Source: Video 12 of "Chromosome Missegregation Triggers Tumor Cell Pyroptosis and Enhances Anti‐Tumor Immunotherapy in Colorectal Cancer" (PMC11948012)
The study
The authors work with colorectal cancer cells and mouse tumours, and ask what the transcription factor YY2 and the mitotic gene BUB1B do in cell division, and what follows for the tumour cells and the immune response.

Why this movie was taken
It is one of a set of three of human colorectal cancer HCT116 cells: control vector (Video 11), YY2 overexpression (Video 12) and YY2 overexpression with BUB1B knockdown (Video 13). By its caption number this is the YY2-overexpressing one; nothing in the frames names the condition, and the file number does not follow the video number, so this is not fully certain. Single panel. Nuclei are stained with the live DNA dye Hoechst 33342, apparently shown here in green. Inverted fluorescence microscope, 37 °C, one image every 5 min; 21 frames, printed clock 00:00 to 01:40, read as hours:minutes. Played at 200 ms per frame. No scale bar is visible in the frames seen.

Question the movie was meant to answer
How does the DNA of a cell in this condition look and change over time as the cell goes through division, and how long does each stage take?

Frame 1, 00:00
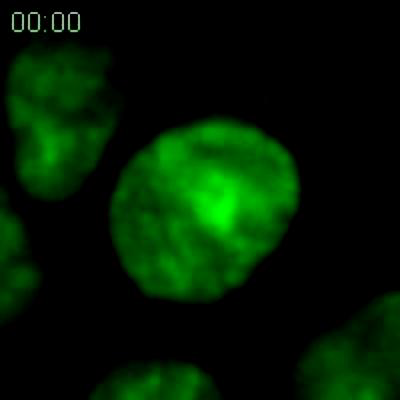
These HCT116 colorectal cancer cells are seen only through their DNA: Hoechst binds it, so the signal reports chromatin amount and packing, while spindle, kinetochores and cell membrane stay invisible. In a normal division, condensin and mitotic kinases compact the replicated chromosomes, the nuclear envelope breaks down, and microtubules capture the kinetochores and align the chromosomes. BUB1B encodes BubR1, which helps stabilise those attachments and, in the mitotic checkpoint complex, restrains APC/C-Cdc20 until every kinetochore is attached; only then do sister chromatids separate. The experiment asks whether extra YY2, probably the condition here, changes the timing or accuracy of this sequence, with the BUB1B knockdown movie testing whether BubR1 mediates the effect.

The central cell has not visibly entered prometaphase. Its chromatin still fills a large, rounded nucleus with a smooth, sharp border, which suggests an intact envelope, and no separate chromosomes are resolved. The nucleus is larger and brighter than its neighbours, which look like interphase nuclei, so it has probably replicated its DNA and sits in G2 or very early prophase. The dense central patch could be heterochromatin, perhaps around a nucleolus, early condensation, or a nuclear fold adding thickness; one frame cannot separate these.

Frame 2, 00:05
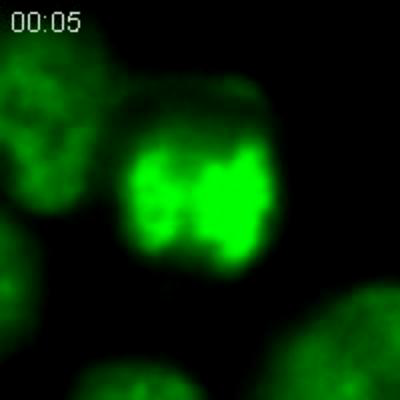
The central cell has entered mitosis: its chromatin, spread through a large smooth nucleus five minutes ago, is now packed into dense, lumpy masses covering about a third less area. The loss of the smooth nuclear border suggests envelope breakdown, which would let microtubules reach the kinetochores. Condensin-driven compaction explains the smaller area, but not all of the brighter Hoechst signal: the interphase neighbours also brighten and blur, so focus or display scaling changed as well. Compaction this fast favours prophase over G2 at the start.

The chromatin forms two unequal masses joined by a weaker bridge. This is most likely prometaphase, with motors and microtubules gathering chromosomes unevenly, perhaps around a spindle between the clumps. Anaphase would look partly similar, but getting there within five minutes would be extraordinarily fast for human cells, which usually need tens of minutes, and the masses are unequal and still joined. If the clumps merge into a plate, prometaphase is confirmed; if they move apart, segregation was premature. Neighbouring nuclei remain in interphase.

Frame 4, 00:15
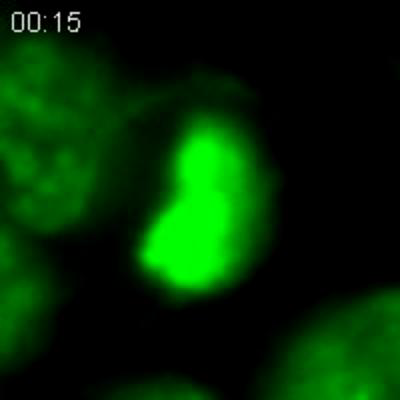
The chromosomes are congressing: the two clumps have merged rather than moved apart, which confirms prometaphase and argues against premature segregation. At 00:10 the chromatin formed an open ring around a darker core, and five minutes later it is a compact, elongated mass. In other human cells, early prometaphase chromosomes often form a ring around the growing spindle, and kinetochore motors and microtubules then pull them onto its equator. The same is probably happening here, though the spindle may also have turned, so that a ring seen end-on now appears as a plate seen nearly edge-on.

Alignment looks incomplete. The mass is pinched and much thicker at one end, and a dimmer chromatin shoulder lies along one flank; this could be chromosomes still to congress or a tilted plate partly out of focus. With unattached kinetochores, BubR1-containing checkpoint complexes would still hold back APC/C, but Hoechst cannot show that. No sister separation is visible yet.

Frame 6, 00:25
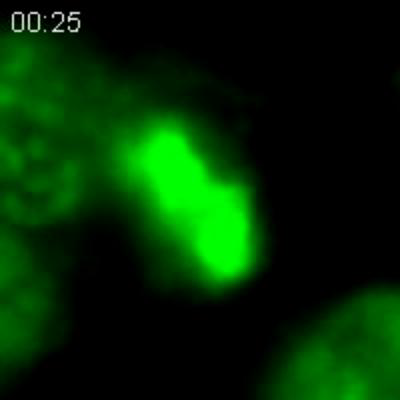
The spindle has gathered the chromosomes into a metaphase-like plate and is now turning it. By 00:20 the chromatin had narrowed to a straight bar and the dim shoulder was gone, which fits late congression, or a tilted plate coming edge-on. A small bump on one face could be a chromosome not yet aligned, or just protruding arms.

By 00:25 the bar has swung by nearly 50° and looks kinked, its two halves offset, with blurred chromatin along the other flank. In other human cells, cortical dynein pulls on astral microtubules to rotate the spindle; that probably happens here, with some tilt out of focus. A tilted plate could explain the kink, but so could poorly aligned chromosomes, and saturated Hoechst signal hides gaps inside the mass.

No two parallel sister sets have appeared, so anaphase is not visible 20–25 minutes after probable envelope breakdown. This is an ordinary duration, compatible with an active checkpoint but not a measure of BubR1.

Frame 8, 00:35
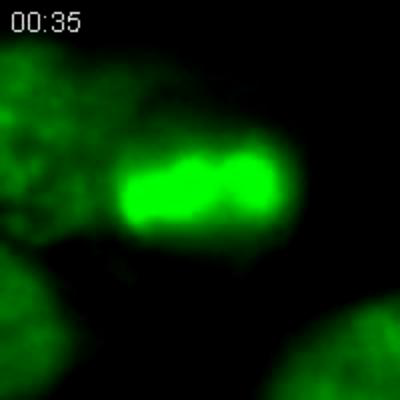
The spindle keeps turning the chromosomes without separating them. The chromatin's long axis swings by roughly 60° in ten minutes, while nearby interphase nuclei barely change orientation. At 00:30 the bar opens into a broad, uneven array, with two dense masses and dimmer chromatin between and beside them; by 00:35 it is a compact bar again. Tumbling, which exposes the plate's face and then its edge, explains this best. Transient loosening of the plate followed by re-congression is also possible.

The division into two unequal parts persists in all three views, so the kink I noted at 00:25 is probably a real irregularity of the plate, not tilt alone. It could be a hollow where the spindle passes through or incompletely aligned chromosomes. The parts lie end to end and remain joined, unlike the parallel sister sets of anaphase. About 30–35 minutes after probable envelope breakdown, the cell still holds its chromosomes together, consistent with an unsatisfied checkpoint or only recently completed alignment.

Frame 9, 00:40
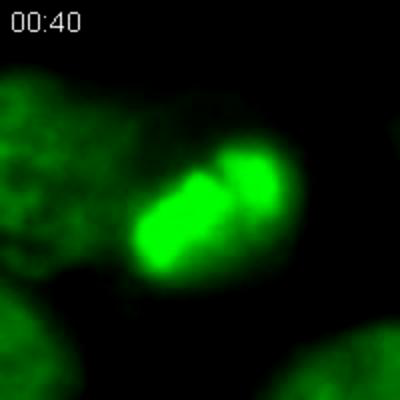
The spindle keeps turning, but the chromosome array no longer looks like one straight plate. The larger mass has swung by about 30°, and a narrow dim cleft now separates it from the smaller mass, which lies partly crosswise at its end. Weaker Hoechst signal still connects them along one flank, so they are probably not fully apart.

This is unlikely to be anaphase: the distance between the two centres has barely changed, the masses are unequal, and the larger one points along the line joining them rather than facing its partner as a sister set would. A tilted, bent plate or ring could open such a cleft. Otherwise, the smaller mass could be chromosomes that have not joined the plate, or one arm of a plate distorted by a multipolar spindle; without a spindle marker these cannot be separated.

The recurring division strengthens the case for irregular alignment. About 35–40 minutes after probable envelope breakdown, continued checkpoint delay is plausible, but not shown.

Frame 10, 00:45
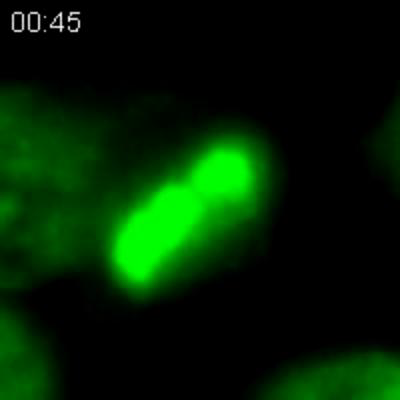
The chromosomes are lining up again as one plate, with no sign of sister separation. The smaller mass, which lay partly crosswise at 00:40, now points along nearly the same line as the larger one, and the dim cleft has narrowed to a notch with chromatin across it. This weakens the idea that the smaller mass was one arm of a multipolar array and favours a bent or tilted plate, though recent congression of stray chromosomes would look similar. The array has turned only about 10°, so the spindle's rotation has slowed, perhaps as cortical pulling forces come into balance.

Dimmer chromatin persists along the same flank, probably the out-of-focus side of a tilted plate or ring, although unaligned chromosomes are not excluded. About 40–45 minutes after probable envelope breakdown, sister chromatids still appear to be held together. If the last kinetochores are now attaching, anaphase could follow soon; a further long wait would point to checkpoint delay.

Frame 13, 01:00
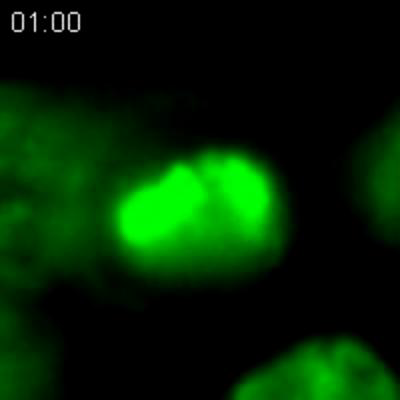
The cell is still holding its sister chromatids together 55–60 minutes after probable envelope breakdown, so the anaphase I thought might follow soon has not come. This is not yet a clear delay: in an earlier HCT116 study of YY2 with the same stain and 5-minute interval, control cells took about 53 minutes on average from envelope breakdown to anaphase and YY2-overexpressing cells about 74 (PMC11234461). The wait is at the upper side of the control average and compatible with either. BubR1 activity is invisible, and strong illumination can itself prolong mitosis in human cells (PMC10620154).

The chromosome array barely changes until 00:50, joins into a continuous, hooked bar by 00:55, then opens by 01:00 into an arch with broad, dim chromatin beneath it. The spindle is probably tipping again, exposing a ring-shaped plate whose far side lies out of focus, which would also explain the persistent dim flank. A plate bent by a multipolar spindle, or chromosomes slipping out of alignment, could look similar. Anaphase is unlikely because the two masses remain unequal, bridged and about as far apart as at 00:45.

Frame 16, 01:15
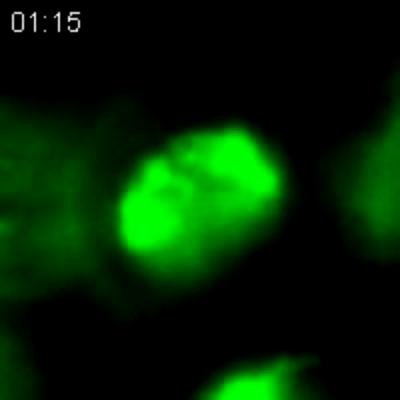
The cell still has not cleanly separated its chromosomes 70–75 minutes after probable envelope breakdown, now well past the roughly 53-minute control average (PMC11234461), so a mitotic delay has become likely. The array keeps opening: a sharp cleft at 01:05 is bridged again by 01:10, and by 01:15 the two densest masses are more equal and their centres roughly a quarter farther apart than at 01:00. Dimmer chromatin and short strands still span the gap. A tilted ring plate could give this view, since the overall chromatin outline has hardly lengthened, but a disorganised plate or early anaphase with lagging or bridging chromosomes is now harder to dismiss. Continued movement apart would favour anaphase; reclosure would favour a tilting or loosening plate.

A neighbouring nucleus, textured and interphase-like at 01:00, becomes much brighter, smaller and lumpy by 01:05, then extends a thin chromatin projection by 01:15. It has probably entered mitosis, repeating the central cell's rapid compaction, though it is cut off by the field edge and apoptotic condensation is not excluded.

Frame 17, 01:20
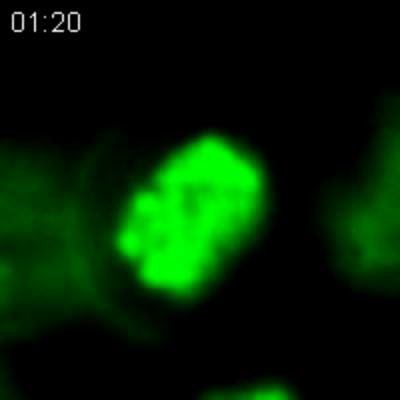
The chromosomes have not moved apart. The gap between the two dense masses has filled with chromatin, leaving only small dark openings, and their centres are closer together than at 01:15, with the whole outline slightly shorter. This clearly weakens the early-anaphase reading, though anaphase with extensive bridging is not fully excluded.

The flank that was dim and blurred is now much brighter and better defined, and the array's long axis has swung by roughly 25°. The spindle has probably turned the broad face of a plate or ring into focus, with the openings perhaps marking where spindle microtubules pass through. A plate that has loosened and scattered would look similar. Two small lumps protrude from one side and could be unaligned chromosomes or only arms extending outward.

About 75–80 minutes after probable envelope breakdown, delay before anaphase looks still more likely. Persistent unattached kinetochores could sustain it through the checkpoint, but neither attachment nor BubR1 is visible. The neighbouring condensed nucleus is now mostly outside the field, so its fate cannot be judged.

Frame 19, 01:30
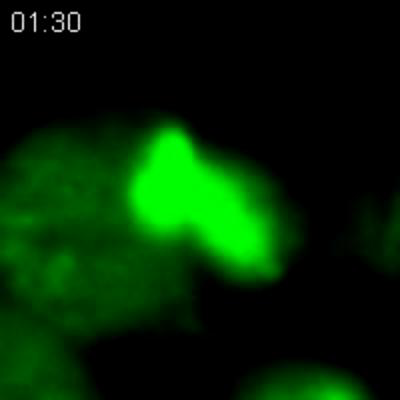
The cell still has not cleanly separated its chromosomes 85–90 minutes after probable envelope breakdown, so the delay persists. By 01:25 the broad array with small openings has closed into a compact oval mass, with dimmer chromatin along one flank. This argues against lasting chromosome scatter: a plate or ring has probably tipped from face-on to oblique again, although rapid re-congression would look similar.

By 01:30 the chromatin opens into a bent, three-armed shape, with a short, thick lobe and a longer bar diverging from a shared, fully joined region. A folded or tilted plate could explain this, but so could a Y-shaped plate on a multipolar spindle, which I had played down at 00:45 and which deserves weight again. Early anaphase with the sister sets still joined at one end is also possible, and saturated Hoechst signal could hide a narrow gap. Continued parting of the two long arms into parallel sets would favour anaphase; return to one bar would favour tumbling.

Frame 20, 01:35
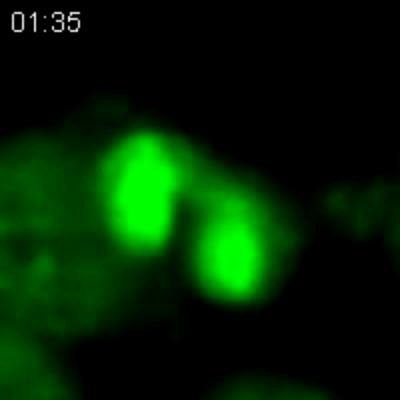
The cell has probably entered anaphase, about 85–95 minutes after probable envelope breakdown. The joined, three-armed chromatin of 01:30 has parted into two dense masses that lie nearly parallel and side by side, as sister sets should, with their centres at least a third farther apart than those of the two main arms five minutes ago. The centres of the densest chromatin were almost this far apart at 01:15, but the gap is now much darker and the whole array is longer than at any earlier time. That makes early anaphase the better reading of the 01:30 shape and weakens the multipolar one. If so, APC/C-Cdc20 has probably triggered securin and cyclin B destruction, freeing separase to cut cohesin while the spindle pulls the sisters apart.

The two sets do not yet look equal: one has the larger bright area, though its partner may simply be less in focus. Dimmer chromatin arches between them at one end, perhaps lagging chromosomes, a bridge, or out-of-focus arms. A tilted ring could also give two dense sides joined by a dim arc, so further separation is needed to confirm anaphase. The delay is compatible with checkpoint activity, but does not identify BubR1 as its cause.

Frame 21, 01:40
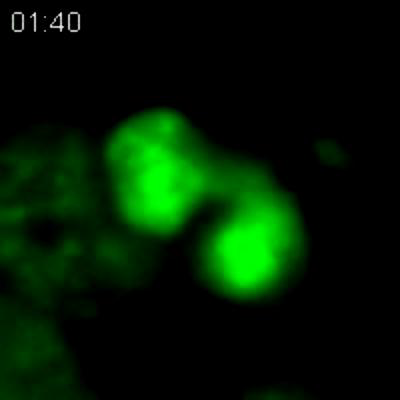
The two chromatin masses stay apart instead of reclosing, and the cleft between their facing sides has darkened almost to background, which favours anaphase over another tumbling plate. They have hardly separated further: their centres are at most about a tenth farther apart than at 01:35. Their total Hoechst signals are now closer to equal, as expected of sister sets. The chromatin in one mass is broader, less intense and lumpy, and its partner is rounder. This could be early telophase, with condensin-packed chromosomes starting to loosen as Cdk1 activity falls. A changed focal plane, suggested by the neighbouring nucleus gaining texture, could also contribute.

Dim chromatin still joins the masses at the same end. It could be a bridge or lagging chromosomes, but similarly dim signal links the sister masses just after separation in the control movie of this set, so it does not by itself show faulty segregation. The cell could still leave mitosis without completing it; the movie ends before cleavage or two separate nuclei can be seen.

Overall, this cell spent roughly 85–95 minutes between probable envelope breakdown and probable anaphase. That is longer than the averages of about 53 minutes for control and 74 for YY2-overexpressing HCT116 cells in an earlier study (PMC11234461). It fits a prolonged checkpoint, but one cell cannot attribute it to YY2 or BubR1.

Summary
A dividing cell compacts its replicated DNA, attaches each chromosome to the spindle, and should separate the sisters only after the checkpoint, of which BubR1 is a part, stops restraining APC/C. At 00:00 this HCT116 cell had a large, smooth nucleus, probably in late G2 or early prophase. By 00:05 its chromatin had condensed and the nuclear outline was gone, so the envelope had probably broken down. The chromosomes formed a ring at 00:10 and a bar-like plate by 00:20. From 00:25 to 01:25 the array repeatedly turned, opened and closed without lasting separation. Tilting of a ring-shaped plate explains most of this, including the broad face with small openings at 01:20, although unstable alignment is not excluded. A three-armed shape at 01:30 parted by 01:35 into two side-by-side masses, probably anaphase, one with a larger bright area. At 01:40 they remained apart across a darker cleft, more equal in total signal, one looking looser, with dim chromatin joining them at one end. The movie ends before two separate nuclei are seen.

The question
The movie answers this partly. Mitotic entry is clear: condensation falls between 00:00 and 00:05. Congression to a first plate-like bar took until about 00:20. The chromosomes then stayed together until probable anaphase, first visible at 01:30 or 01:35. Envelope breakdown to anaphase therefore took roughly 80–95 minutes, slightly wider than my earlier range because 01:30 may already be anaphase. That is long: the control cell of Video 11 took about 40–50 minutes, and in an earlier study with the same stain and interval HCT116 controls averaged about 53 minutes and YY2-overexpressing cells about 74 (PMC11234461). The cell of Video 13 (YY2 with BUB1B knockdown) is already condensing when its movie starts, so its duration cannot be matched cleanly. Most of the present cell's time was spent in a prometaphase- or metaphase-like state. Exact metaphase onset, the completeness of segregation, and the length of telophase cannot be read. One cell of probable identity cannot show that YY2 or BubR1 caused the delay; that needs many cells from all three conditions.

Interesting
1. The chromosome array keeps swinging for over an hour (00:25–01:30), in steps of up to about 60° in five to ten minutes, whereas the control plate in Video 11 holds its direction for about 25 minutes before tipping. The spindle may lack stable cortical anchoring, or simply rotate during a long delay. I am fairly sure of the reorientation, unsure of the cause. Tubulin and centrosome markers in three-dimensional imaging, with dynein or NuMA perturbation, would test this and reveal any multipolar spindle.

2. Dim chromatin links the two masses at 01:35 and 01:40. It could be a bridge or lagging chromosomes, and so a source of aneuploidy, or only out-of-focus arms. A similar dim link appears between sister masses in the control, so my confidence in a defect is low. Longer z-stack imaging, with centromere labels and staining for PICH-coated ultrafine bridges, would separate these and show whether micronuclei form.

3. One mass looks broader and less dense by 01:40, soon after parting. This could be early decondensation during mitotic exit, including exit before segregation finishes, or a focus change, since a neighbouring nucleus also sharpens. My confidence is low. Cyclin B1 and nuclear-envelope reporters would time the exit; lower Hoechst exposure, or labelled histone instead, would test phototoxicity as a cause of the delay.

